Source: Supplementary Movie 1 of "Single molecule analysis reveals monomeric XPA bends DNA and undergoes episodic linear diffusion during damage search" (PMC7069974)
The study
The authors use atomic force microscopy and single molecule fluorescence microscopy on purified proteins, with no cells, to study how XPA, a nucleotide excision repair protein, interacts with damaged and non-damaged DNA.

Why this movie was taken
It is part of the DNA tightrope assay. Long DNA molecules (>40 kbp) are suspended between 5 µm silica beads in a flow cell, and flow is turned off for recording. His-tagged full-length human XPA carries a quantum dot (705 or 605 nm) attached through an anti-His antibody; the quantum dot is the fluorescent signal, and no DNA stain is mentioned. Single greyscale panel, oblique-angle 488 nm excitation, about 10-12.5 frames per second, printed clock (min:s) from 00:00 to 04:59. Scale bar 2 µm. The text cites this movie with an example on non-damaged lambda DNA labelled with a 705 nm dot; whether it is that same particle is not stated.

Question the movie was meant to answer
What does a labelled XPA particle on DNA do over five minutes of observation?

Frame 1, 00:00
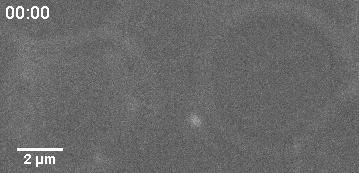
Human XPA is a scaffold protein of nucleotide excision repair, the pathway that cuts out bulky, helix-distorting lesions such as UV photoproducts. In cells it has no known enzymatic activity. It helps TFIIH verify the damage and positions RPA and the ERCC1-XPF nuclease around the opened DNA. Here purified XPA is alone with DNA stretched between silica beads, so there are no partner proteins and no ATP-driven motor to move it. Any travel should come from thermal motion along the helix, checked by how tightly XPA grips the DNA. The experiment asks whether bound XPA stays put, slides, pauses or falls off, which bears on how a scarce lesion could be found within a vast excess of normal DNA.

At the start, one XPA particle appears to be held on a tightrope: a single compact quantum dot signal lies between faint rounded outlines that are probably the beads. The DNA is unstained, so its path must be inferred, and the spot gives the label's position rather than the protein's shape or whether it is a monomer or dimer. Much weaker smudges nearby cannot be assigned to XPA. One frame cannot tell a stationary complex from a mobile one.

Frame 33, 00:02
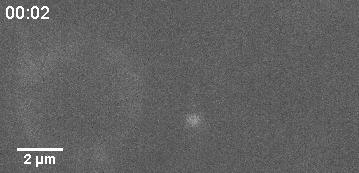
The XPA particle stays bound and holds one place over these two seconds. The centre of its quantum dot signal stays within about 0.02 µm, roughly 60 base pairs of extended B-form DNA, which is no more than localisation error. A free protein-dot complex in still buffer would be expected to diffuse several micrometres in this time and smear or vanish, so attachment is the better reading, most likely to the unstained DNA. The particle lies roughly 1 µm outside the rim of one bead and about 2.5 µm from the other, so it is probably not stuck to a bead.

Staying in place for two seconds does not prove that XPA is locked to one sequence. It may be pausing in a tight grip, or the window may simply be short. The bead outlines fade as the whole background dims while the dot persists, so that change reports lighting or background, not XPA release.

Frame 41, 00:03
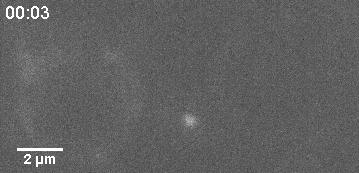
XPA remains bound and begins to shift along the DNA. After holding still, the centre of its quantum dot signal moves about 0.2 µm, some 600 base pairs if the DNA is fully extended, with almost no sideways change. That is about ten times the scatter while it was still, so the displacement is real, although one step does not yet establish sliding.

It heads toward the bead whose outline persists after the light dims, called the first bead here. That bead is about 2.5 µm away and is the farther one: the second bead, visible while the background was bright, has its rim only about 1 µm from the particle on the other side. The tightrope probably runs between them.

Thermal sliding could produce the step, with XPA's contacts to the backbone repeatedly loosening and re-forming; movement of the DNA itself could also contribute. Neither implies directed transport. Repeated back-and-forth displacements along one line would support diffusion on DNA.

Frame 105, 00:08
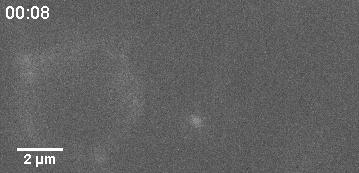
XPA diffuses along the DNA and comes back to where it began, so the back-and-forth test set earlier is met. From 00:03 the particle moves on toward the first bead, reaching about 0.75 µm from its original place near 00:05. It then returns within about two seconds, overshoots by about 0.1 µm, and from about 00:07 to 00:08 sits within about 0.02 µm of its 00:00 position. It covers about 0.9 µm, roughly 2,700 base pairs if the DNA is fully extended, while its sideways position barely changes. The bead outline stays put, so stage drift is unlikely, and DNA bending should move the dot mainly sideways.

The reversal fits a thermal random walk. These few steps suggest a diffusion coefficient of 0.05-0.1 µm²/s, probably 100-fold or more below that of a free protein-dot complex, as expected if XPA's contacts with the helix create friction. Continuous sliding and very short hops look the same here. The exact return could be chance, or the starting place could be a favoured binding site.

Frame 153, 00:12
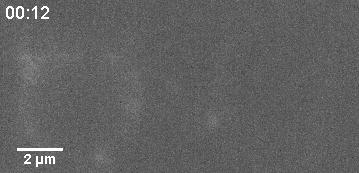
XPA pauses for about three seconds at its starting place and then slides away toward the second bead. From 00:07 to 00:10 the particle keeps within about 0.02 µm of one position, the same one it held at 00:00. In under two seconds it then covers about 0.75-0.8 µm, some 2,300 base pairs if the DNA is fully extended, with the same sideways position, as expected for travel along one tightrope.

The one-way run needs no motor, because diffusion at about 0.1 µm²/s gives a typical displacement of 0.6 µm in that time. The stillness before it is harder to get from that rate, so XPA probably switches between tighter and looser contacts with the helix. Holding the same place twice points to a favoured sequence or chance lesion there, though two visits remain little evidence.

The signal falls to about half as XPA moves out. The spot does not widen, so defocus or motion blur fit poorly; weaker illumination closer to the second bead or dot flicker is likelier, and XPA remains bound.

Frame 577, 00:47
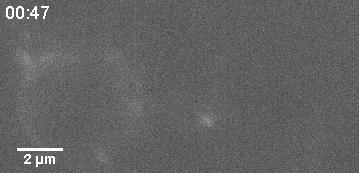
XPA alternates between restless sliding in one stretch and a firm stop at its original place. From 00:12 to 00:37 the particle moves to and fro by 0.1-0.4 µm within fractions of a second, yet stays between about 0.45 and 1.15 µm from its starting place on the second bead's side. It then returns and from 00:38 to 00:44 holds the starting place to within about 0.02 µm, before sliding out again to about 0.5 µm by 00:47. Sideways position hardly changes.

This is a third visit to the same place with the same exactness, which chance revisiting explains poorly. A favoured sequence or a chance lesion is more likely, with XPA gripping tightly there and loosely elsewhere.

The steps in the loose state imply at least 0.03 µm²/s, so XPA is not slow; its range is limited. Free diffusion at that rate would typically carry it about 1.2 µm over 25 seconds, but it keeps to a band about 0.7 µm wide. Weaker favoured sites, or the approach to the second bead, could limit it.

The dot is about twice as bright at the hold as farther out, so brightness tracks position on the DNA as well as flicker.

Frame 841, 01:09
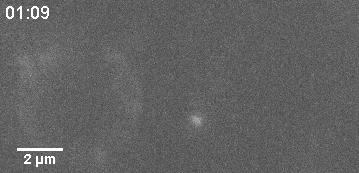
XPA stays bound, keeps sliding on the second bead's side, pauses at its outermost place, and then drops back to its original site. Until 00:55 the particle moves to and fro between about 0.5 and 0.8 µm from that site. It comes briefly to within 0.3 µm, then goes out and from 00:57 to 01:02 sits about 1.07 µm away, within about 0.03 µm. It slides in the middle stretch again until 01:08, and by 01:09 is back at the original site. The whole excursion spans about 1.1 µm, or 3,200 base pairs if the DNA is fully extended, with little sideways change.

The five-second stop shows that XPA can grip at a second place, so one special site does not explain every pause. That place lies roughly 0.5 µm short of where the sliding line meets the second bead, so it may be another favoured sequence, or it may reflect the nearby end of the free DNA.

The label dims on the outer side and brightens on return, so the dimming was not release.

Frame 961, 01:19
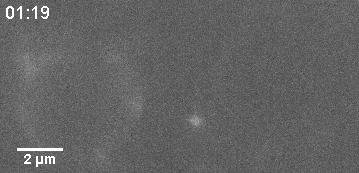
XPA pauses on the DNA again, holding one place for about ten seconds while still bound. From 01:09 to 01:19 its position scatters by only about 0.02 µm, roughly 60 base pairs, which is no more than localisation error. In the loose state it moved several times that between samples half a second apart, so this is a different mode of contact rather than slow diffusion.

The stop lies within about 0.02 µm of the places held at 00:00, 00:07-00:10 and 00:38-00:44. Four visits so exact make a favoured sequence or chance lesion at this position likely, since a conformational change in XPA alone should lock it anywhere along its path. Which of these it is cannot be seen, because the DNA is unstained and unmapped.

The quantum dot dims around 01:10-01:13 and recovers in place, fitting flicker rather than release.

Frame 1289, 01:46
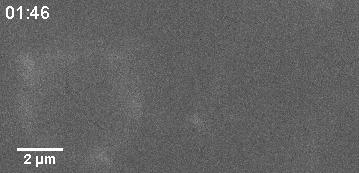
XPA stays paused and bound: the stop that began at about 01:09 has now lasted some 37 seconds. Its position scatters by only about 0.015 µm, roughly 45 base pairs, with no sideways change and no growth of the scatter with time. Any diffusion is far below the 0.03 µm²/s or more of its loose state and is hidden by localisation error, though excursions lasting a fraction of a second could be missed.

This lifetime strengthens the case for a tightly held state, and is far longer than the three- and six-second stops XPA made at this same place. The lengths of stays at one site can differ this much by chance if release is a random event, so a separate, deeper grip is possible but not required. A chance lesion or an easily bent sequence could set the hold. Permanent sticking of the dot is unlikely, because XPA has already left this place more than once.

The quantum dot is very faint at 01:46 but still visible in the same place, so this is not evidence of release.

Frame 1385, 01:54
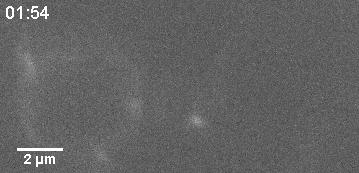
XPA remains paused and bound, extending the stop that began near 01:09 to about 45 seconds. Its position in these eight seconds scatters by only about 0.01 µm, some 30 base pairs if the DNA is fully extended and within localisation error, so there is no sign yet that the grip is loosening. The longer stop adds weight to a tightly held state, but cannot tell a lesion from a favoured sequence.

The quantum dot recovers from its faint state in about half a second at the same position, so XPA most likely stayed bound throughout; loss and replacement at the same spot so fast would be an unlikely coincidence. The bead outlines do not dim and recover with it, which points to dot blinking rather than a change in illumination.

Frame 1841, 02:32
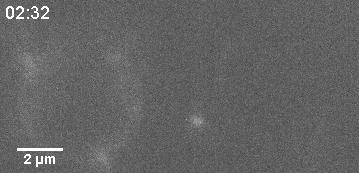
XPA is still held at the same place, about 83 seconds after the stop began near 01:09, but its grip now slips for moments at a time. From 01:54 the particle keeps within localisation error, about 0.015 µm or 45 base pairs, for half a minute. At 02:25 it is about 0.2 µm toward the second bead, and half a second later it is back. At 02:30 it is briefly almost 0.7 µm out, some 2,000 base pairs if the DNA is fully extended, and about half a second later it is within 0.1 µm of the hold; by 02:32 it sits there exactly.

The uninterrupted part of the hold therefore lasted roughly 75-80 seconds. Between slips there is no measurable diffusion, at most about 10⁻⁵ µm²/s. Slips that reverse within a second argue against a permanently snagged dot. They fit XPA's contacts letting go, a short slide, and recapture by a sticky site, a lesion or favoured sequence. An elastic pull back to the site is also possible.

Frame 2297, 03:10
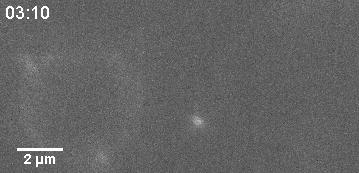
XPA's long hold on the DNA breaks, so it is reversible, and XPA then returns to exactly the same place. Brief slips of 0.1-0.2 µm toward the second bead continue at 02:34 and 02:50, each followed by return. At about 02:55 the particle leaves, and from 02:56 to 03:01 it lies 0.2-0.45 µm out on the first bead's side. By 03:02 it is back at the hold, where it stays within about 0.02 µm through 03:10. Sideways position barely changes, which fits sliding over some 2,000 base pairs in all.

Apart from the short slips, XPA had held this place from 01:09 to 02:55. A dot snagged for good or protein cross-linked by light is now unlikely. Recapture from both sides of one position, with such exactness, favours a sticky DNA site, perhaps a sequence or chance lesion, over a change in XPA alone.

The particle stays bright on this side, whereas it dims on the second bead's side, so the dimming depends on place rather than on movement.

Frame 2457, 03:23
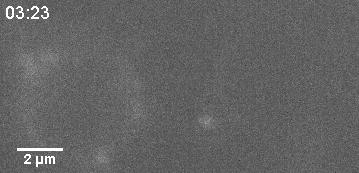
XPA stays firmly at its old stopping site and only at the end slips off again, still bound. From 03:10 the particle keeps within about 0.02 µm of one place, apart from two momentary shifts of about 0.13 µm toward the second bead. The stay that began near 03:02 thus lasts about 21 seconds. At 03:23 the particle is about 0.4 µm out on the second bead's side, some 1,200 base pairs if the DNA is fully extended, having been at the site about half a second earlier. Sideways position barely changes, as expected for travel along the tightrope.

This is the new long stop that was set as a test, and it strengthens the sticky-site explanation. The departure looks like the momentary slips seen during the long hold, so whether XPA has truly left is not yet clear. Its dot is dimmer at 03:23, as it usually is on this side, and XPA has not been released.

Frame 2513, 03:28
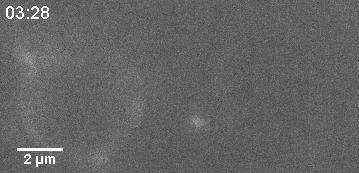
XPA snaps back to its old stopping site and holds there, still bound. Within about half a second of 03:23 the particle moves roughly 0.4 µm back, some 1,200 base pairs if the DNA is fully extended. It then scatters by only about 0.02 µm through 03:28, within localisation error and with no sideways change. The excursion therefore lasted about a second or less, and was another momentary slip rather than a lasting departure.

The jump alone corresponds to at least 0.1 µm²/s, like the first mobile burst, whereas the stay shows no measurable diffusion. One slow rate cannot describe both, so switching between loose and tight contacts fits better. The return to the same place within a few hundredths of a micrometre again favours a sticky sequence or chance lesion. An elastic pull back to the site is also possible, but the long stays farther out earlier in the recording weaken it.

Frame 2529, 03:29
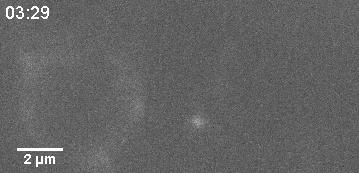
XPA stays bound and paused at the site it returned to, with no sign that its grip is loosening. Over roughly a second its quantum dot signal keeps within about 0.01-0.02 µm, some 50 base pairs if the DNA is fully extended and within localisation error. The stay that began around 03:24 now lasts about five seconds.

In the loose state XPA usually shifts about 0.2 µm in half a second, so even this short stillness favours the tight grip, and with the preceding seconds the case is good. How long it will last cannot be judged, since stays at this site have ranged from a few seconds to over a minute. The patchy glow at the first bead's edge fluctuates independently of XPA and says nothing about its binding.

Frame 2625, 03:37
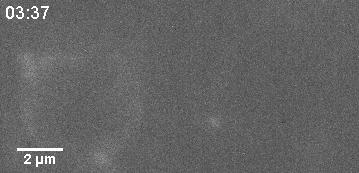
XPA's grip loosens within about half a second, so the stay that began around 03:24 ends after about six seconds. By 03:30 the particle is about 0.6 µm out on the second bead's side. It comes back over the next second and a half, sits within about 0.03 µm of the old site from about 03:32 to 03:35, then slides out again to about 0.7 µm by 03:37, roughly 2,100 base pairs. Sideways position stays constant, so it remains bound and moving along the DNA.

These steps suggest about 0.05-0.1 µm²/s, though so few define a rate poorly. They fit thermal sliding with loose contacts. The exact return again marks the site as sticky, yet this visit lasted only two to three seconds, so capture there does not guarantee a long hold. If release is random, brief and long stays can both come from one kind of grip. An elastic tether is less supported, because the particle spends time at several displaced positions.

The label is dimmer at the outer positions, as in earlier excursions to this side, which probably reflects the illumination near the second bead.

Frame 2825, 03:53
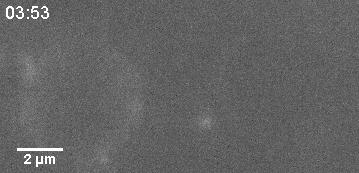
XPA stays bound and keeps sliding in its loose state on the second bead's side, then heads back toward its old stopping site. From 03:37 the particle moves about 0.35 µm farther out and is near 1.07 µm from the site at 03:40 and 03:42. It comes in to about 0.55 µm, goes out to the same outer place at 03:47 and stays there about two seconds within about 0.02 µm, then moves between about 0.5 and 0.75 µm. By 03:53 it is about 0.35-0.4 µm from the old site and still moving in. The range is about 0.7 µm, or 2,100 base pairs, with little sideways change.

Steps in this stretch suggest at least 0.03 µm²/s. The outer place is the same one where XPA stopped for five seconds around 01:00, to within a few hundredths of a micrometre, so it is probably a second, weaker stopping place rather than a chance match. XPA was not seen beyond it here.

The label is about half as bright in this whole stretch as at the old site, somewhat brighter at the outer place, so dimming goes with position and not with release.

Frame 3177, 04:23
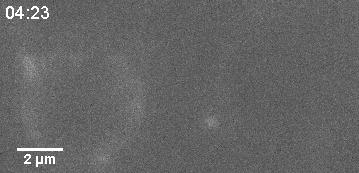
XPA drops back into its tight grip at the old site for about 28 seconds, then slides off again, still bound. By 03:54 the particle is at the site. It stays there to within about 0.02 µm, roughly 60 base pairs, until 04:22, apart from one momentary slip of about 0.5 µm toward the second bead near 04:18 that reverses within about a second. By 04:23 it is about 0.6 µm out on that side, some 1,700 base pairs, consistent with a return to the mobile state.

This is another long stop at the same place, within a few hundredths of a micrometre of the earlier holds once a slow creep of under 0.1 µm over the recording is allowed for. It strengthens the case for a sticky sequence or chance lesion. Stays there have ranged from about two seconds to more than a minute, so capture is repeatable but release is irregular. Random release, XPA's conformation or its oligomeric state could each explain that. The dimmer dot at 04:23 is not evidence of release.

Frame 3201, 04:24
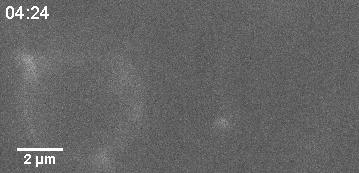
XPA's grip stays loose after the 28-second hold, and it slides rapidly while still bound. The particle shifts between about 0.5 and 0.75 µm from the old site, then moves about 0.55 µm farther toward the second bead within about half a second, some 1,700 base pairs if the DNA is fully extended. Sideways position is unchanged, as expected for travel along the tightrope.

The earlier shifts exceed localisation error, so XPA was already moving. The last step would be large for 0.03 µm²/s but is ordinary at 0.1 µm²/s or more, as in the early bursts. One step defines a rate poorly, and sliding cannot be told from brief hops off and back onto the helix.

XPA ends about 1.07 µm from the old site, at the same outer place where it stopped around 01:00 and 03:47. A weak site there, or the nearness of the second bead, could account for the repeat; whether XPA pauses here is not yet visible.

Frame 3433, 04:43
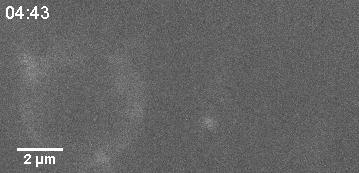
XPA stays bound and mobile, stopping for a few seconds at its outer place before sliding on. By 04:26-04:28 the particle is back between about 0.5 and 0.8 µm from the old site. It then returns to the outer place, about 1.07 µm out, and stays there from 04:29 to 04:33, mostly within about 0.03 µm. After that it moves to and fro between about 0.5 and 0.9 µm, ending near 0.5 µm at 04:43. Sideways position hardly changes.

The stop of about four seconds matches the one around 01:00 in place and length. It supports a second, weaker stopping place for XPA on this DNA, perhaps another favoured sequence, although the nearby second bead may also hold it up. Between stops XPA keeps shifting by 0.1-0.2 µm within half a second, so the loose state persists, with at least 0.03 µm²/s over short times. Its confinement to a narrow band, rather than slow sliding, limits how far it gets.

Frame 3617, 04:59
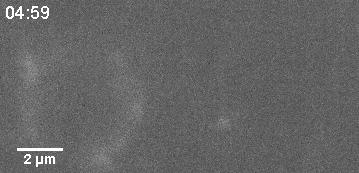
XPA is still bound and mobile when the recording ends. The particle keeps moving to and fro between about 0.5 and 0.85 µm from its old stopping site, with one brief visit to the outer place near 04:48, and ends there again at 04:59, about 1.1 µm out. Most half-second steps are 0.1-0.3 µm, several times the localisation error at the old site, so XPA is still in its loose state and shows no clear pause. Sideways position hardly changes. The dot is faint in this stretch, which makes single positions less certain but does not indicate release.

Over nearly five minutes, this particle combined reversible sliding with repeated holds at one place and shorter stops about 1.07 µm away, without visible release. Its residence time is therefore only a lower bound. XPA probably switches between looser search contacts and a tighter grip, and the repeated holding place points to something in the DNA there, but whether that is sequence or a chance lesion stays open.

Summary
XPA is a nucleotide excision repair scaffold with no known enzymatic activity, and here it is alone with DNA, so its movement must be thermal. One quantum dot-labelled particle stayed bound for five minutes and switched between a tight hold and loose sliding on one line. It held a single place at 00:00-00:02, 00:07-00:10, 00:38-00:44, 01:09-02:55 (with slips of about a second from 02:25), 03:02-03:29 (with a slip at 03:23), 03:32-03:35 and 03:54-04:22 (with a slip at 04:18). These visits match to about 0.02 µm once a creep of under 0.1 µm is allowed for, and fill nearly 60% of the time. Within a hold no diffusion is measurable.

Between holds it slid mostly 0.45-1.1 µm away on the second bead's side (00:11-00:37, 00:45-01:08, 03:36-03:53, 04:23-04:59), and twice on the first bead's side (00:03-00:06, 02:56-03:01). Sliding is at least 0.03 µm²/s over short times.

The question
For this particle the answer is clear: it remains on DNA and moves episodically, with reversible sliding and repeated holds at one place. No second spot remains at the holding place while the particle is away, so this is one moving particle and not two blinking ones. No release is visible, so five minutes is a minimum residence time.

The movie answers only partly for XPA generally. It shows one particle on unstained DNA of uncertain identity, with no lesion map and no count of XPA molecules per dot. A companion movie shows a particle that stays essentially still, and another shows one that roams more than a micrometre, so behaviour varies. A review of such tightrope work reports stationary, short-range and long-range XPA particles and episodic pausing, and proposes that XPA's disordered arms fold onto DNA to stop it [PMC8602339]. This movie cannot show the arms, or separate sliding from short hops.

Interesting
1. XPA was recaptured at one place from both sides, at least six times. A favoured sequence or chance lesion probably lies there; a local contact of the DNA with something unseen is an alternative. Confidence: high for revisiting, low for cause. Test: map pauses across many oriented DNAs, with lesions at known positions.

2. Stays at that one place ranged from 2-3 seconds to about 80 seconds without a slip. XPA, reported to be mainly a homodimer in solution [PMC7139726], may change conformation or oligomeric state; but with so few stays, random release from one kind of grip is not excluded. Confidence: high for a held and a mobile state, low for more than one held state. Test: fit dwell times from many full-rate tracks, compare mutants lacking the disordered arms, and use two-colour labelling to detect dimers.

3. XPA stopped repeatedly about 1.07 µm from the hold, notably at 00:57-01:02, 03:47-03:49 and 04:29-04:33, and hardly went farther. This is roughly 0.5 µm short of where the sliding line meets the second bead, so a weaker favoured site or the nearby end of the free DNA could explain it. Confidence: moderate for a repeated place, low for cause. The dot was only about half as bright on this side, without becoming wider, which suggests weaker illumination near the bead. Test: stain the DNA afterwards to locate its attachment, and repeat on longer spans.

